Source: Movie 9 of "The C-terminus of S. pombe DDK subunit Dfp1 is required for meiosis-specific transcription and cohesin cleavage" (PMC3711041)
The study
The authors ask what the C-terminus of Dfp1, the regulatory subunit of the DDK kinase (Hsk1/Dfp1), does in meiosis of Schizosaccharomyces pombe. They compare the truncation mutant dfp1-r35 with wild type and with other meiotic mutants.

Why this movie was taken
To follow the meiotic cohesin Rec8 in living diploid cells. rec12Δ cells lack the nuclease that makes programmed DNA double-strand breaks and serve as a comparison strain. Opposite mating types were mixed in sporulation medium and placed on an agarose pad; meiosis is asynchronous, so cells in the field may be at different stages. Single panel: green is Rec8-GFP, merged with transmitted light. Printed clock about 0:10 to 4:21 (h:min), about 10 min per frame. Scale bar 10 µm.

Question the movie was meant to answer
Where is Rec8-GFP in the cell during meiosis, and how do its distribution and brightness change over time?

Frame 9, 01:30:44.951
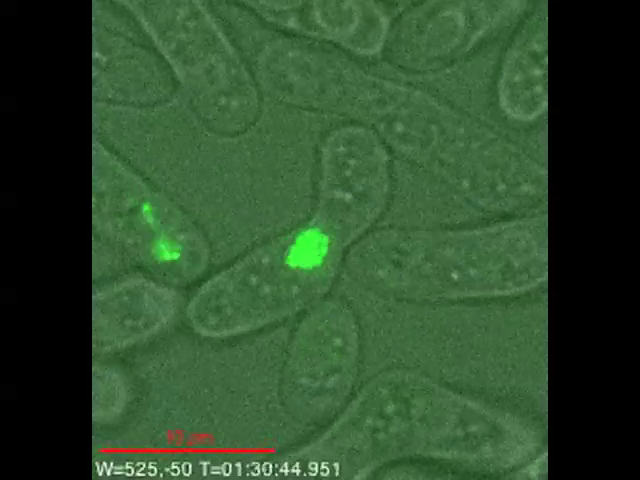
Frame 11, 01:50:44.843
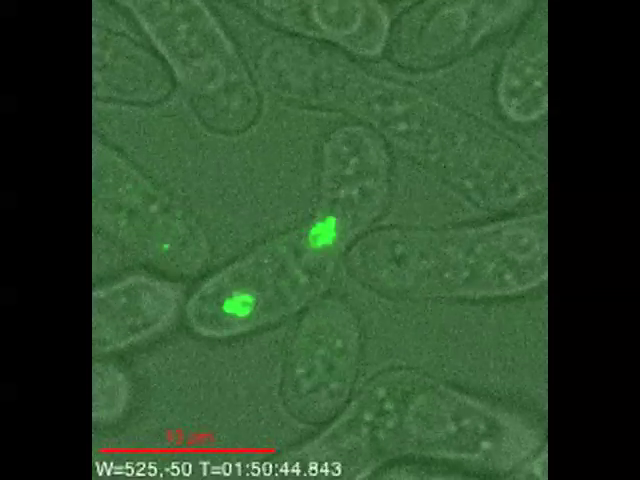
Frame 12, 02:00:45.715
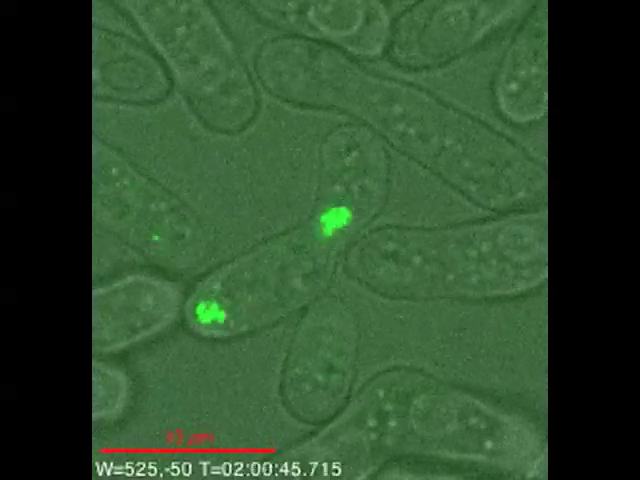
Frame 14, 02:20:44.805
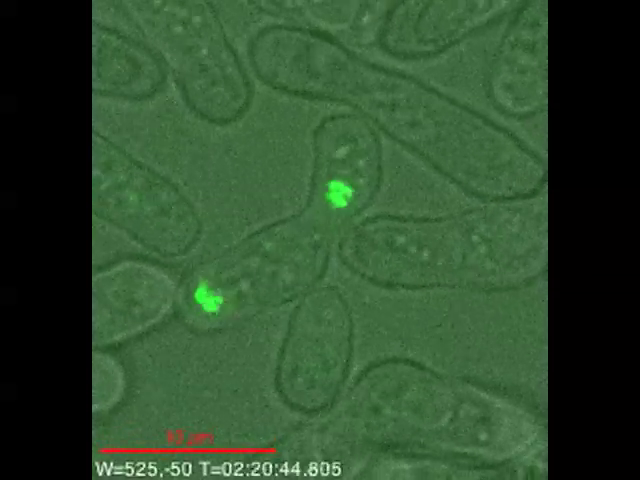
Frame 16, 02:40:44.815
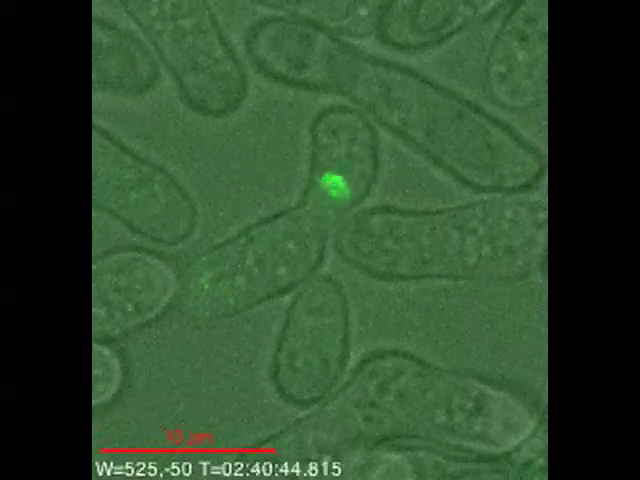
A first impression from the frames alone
Chromosome sets reach pole-to-pole distance with arm-like Rec8 still present; most Rec8 goes 50-70 min after the split. Seen: one bright mass splits at 1:40. Two compact sets are about 6 µm apart at 1:50 and about 10 µm by 2:10, yet both stay bright, lobed and chromatin-wide until 2:30-2:40. Only then do they fall to dots. Known: in normal meiosis I, separase removes arm Rec8 so that crossover-linked homologues can part, so loss should accompany separation. Inference: without crossovers (if this is rec12Δ), arm cohesin does not tie homologues together, so the spindle could elongate and part them before separase acts. That would separate chromosome movement from the cleavage clock. The full spindle-like length is the odd part, because a plain checkpoint delay would be expected to hold the spindle short; loss of resisting tension may let it extend early. The clefted texture of the sets argues against purely soluble nuclear Rec8. Saturation hides partial early loss.

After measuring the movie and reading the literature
Without crossovers, chromosomes part before cohesin leaves
In one fission yeast cell that cannot make crossovers, the two chromosome sets moved fully apart in about 30 minutes yet stayed coated with the cohesin Rec8 for another 20-40 minutes, a delay that the source paper already measured in about 20 such cells.

The mechanism cannot be tested in this movie: it has no spindle, securin, separase or homologue marker, and the Rec8 signal is partly saturated. What can be tested is the order of events, in 1 of 1 scoreable rec12Δ zygote.

In normal meiosis I, crossovers and arm cohesin hold homologous chromosomes together until separase cuts arm Rec8. In this zygote the sets part first. One mass at 1:30 becomes a bridged pair at 1:40. The sets are 6.3 µm apart at 1:50 and 10.1 µm at 2:10. Green area falls only from 1300 to 1076 px by 2:30, then to 404 and 0 px by 2:50. The lower set goes at 2:40 and the upper at 2:50.

Controls differ at matched distance. One wild-type cell is a dim haze at 6.9 µm. One dfp1-r35 cell is bright at 3.9 µm and haze at 6.5 µm.

Some measurements weaken the case. Clipped signal falls about 30% between 1:50 and 2:30, and it was already falling before the split, so partial early loss or bleaching is hidden. Wild type parts and loses Rec8 within one 10-min interval, so its order is unresolved. A second rec12Δ cell looks prompt but is cut by the panel edge. Chromosome-bound rather than freed Rec8 is judged mainly from lobed shape, by eye.

The paper already reports the delay. Fig. 6A shows this zygote. Fig. 6F, by my reading of the bars, has 19 of 20 rec12Δ cells at 30 min or later; the printed means are 50.5 min against 10 in wild type. Four of 20 dfp1-r35 cells are also that late, so delay is not unique to rec12Δ. The authors call it surprising and, because blots resemble wild type, suggest altered localisation.

What they do not say is that homologues without crossovers need not wait for arm Rec8 to be cut. The nearest opened support is budding yeast: Rec8 that cannot be phosphorylated blocks the first division, and deleting SPO11 restores it (PMC2994640). I give this reading about 65%, split between late separase (40%) and slow Rec8 cleavage or release (25%). The stronger claim, a fully elongated spindle with securin still present, gets 30%.

So the observation is real and in print. What remains is a sensible reading of a plotted, unexplained result, to be checked with unsaturated Rec8, tubulin and Cut2 in rec12Δ, with and without Mad2.

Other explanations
(1) The paper's reading: 'not due to changes in protein level, but to defects in localization'. About 15%. For: blots. Against: sets are lobed and compact (solidity 0.91-0.95, CV 0.23-0.27 at frames 11-14), whereas control hazes look smooth and round. That comparison is by eye; control texture was not measured, and clipping affects it. The lower set at frame 15 (CV 0.17, unsaturated) does look haze-like just before it goes.
(2) Saturation: most Rec8 is already cleaved at the split and only a bright remainder is seen. About 10%. Against: both controls, filmed and shown in the same way as far as can be told, drop below threshold within one frame. For: clipped signal declines by about 30% after separation.
(3) Checkpoint delay with a short spindle: about 5%; poorly fits 9-10 µm. A checkpoint delay with a long spindle is part of the best explanation, not a rival.
(4) Focus, bleaching or frame errors as the whole account: under 3%.

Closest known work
PMC3711041 (source, opened): nearest; same cell, same delay, quantified. Left as new: only the mechanistic reading and the distance measurement.
PMC2994640 (opened; budding yeast): Rec8-GFP mostly leaves chromatin with securin destruction and spindle-pole segregation; nonphosphorylatable Rec8 persists and blocks meiosis I division; SPO11 deletion restores it. Same principle; differs in organism and in using mutant Rec8.
PMC8061696 (opened; fission yeast): centromere and spindle dynamics in rec12Δ with Cut2 marking metaphase, anaphase A impaired in rec12Δ; Rec8 loss timing not in the passages read.
PMC4960654, PMC7617576, PMC7529219, PMC9656630: opened in passages; none read gives Rec8 timing against separation in recombination-deficient cells.
Leads from memory, not opened: the EMBO J 2003 study of noncleavable Rec8 in fission yeast (the id I tried was not in the open collection) and a JCB 2008 study of checkpoint activation at meiosis I (not returned).

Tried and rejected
Left-hand cell of Movie 9: its mass looks split at frame 9 and is dots at frame 10, which taken at face value is prompt loss and counts against the claim. Not used either way: the cell is cut by the panel edge, the mass is partly outside at frames 4-5, and the roughly 1000 px seen later could be one set of a pair. Fig. 6F does have 1 rec12Δ cell at 10 min.
Focus, noise and repeated frames were tested and rejected as the cause. Saturation was tested and stays a limit. Movie s4 is not informative. A texture measurement of control hazes was not made and can no longer be run, as the call budget is used up.

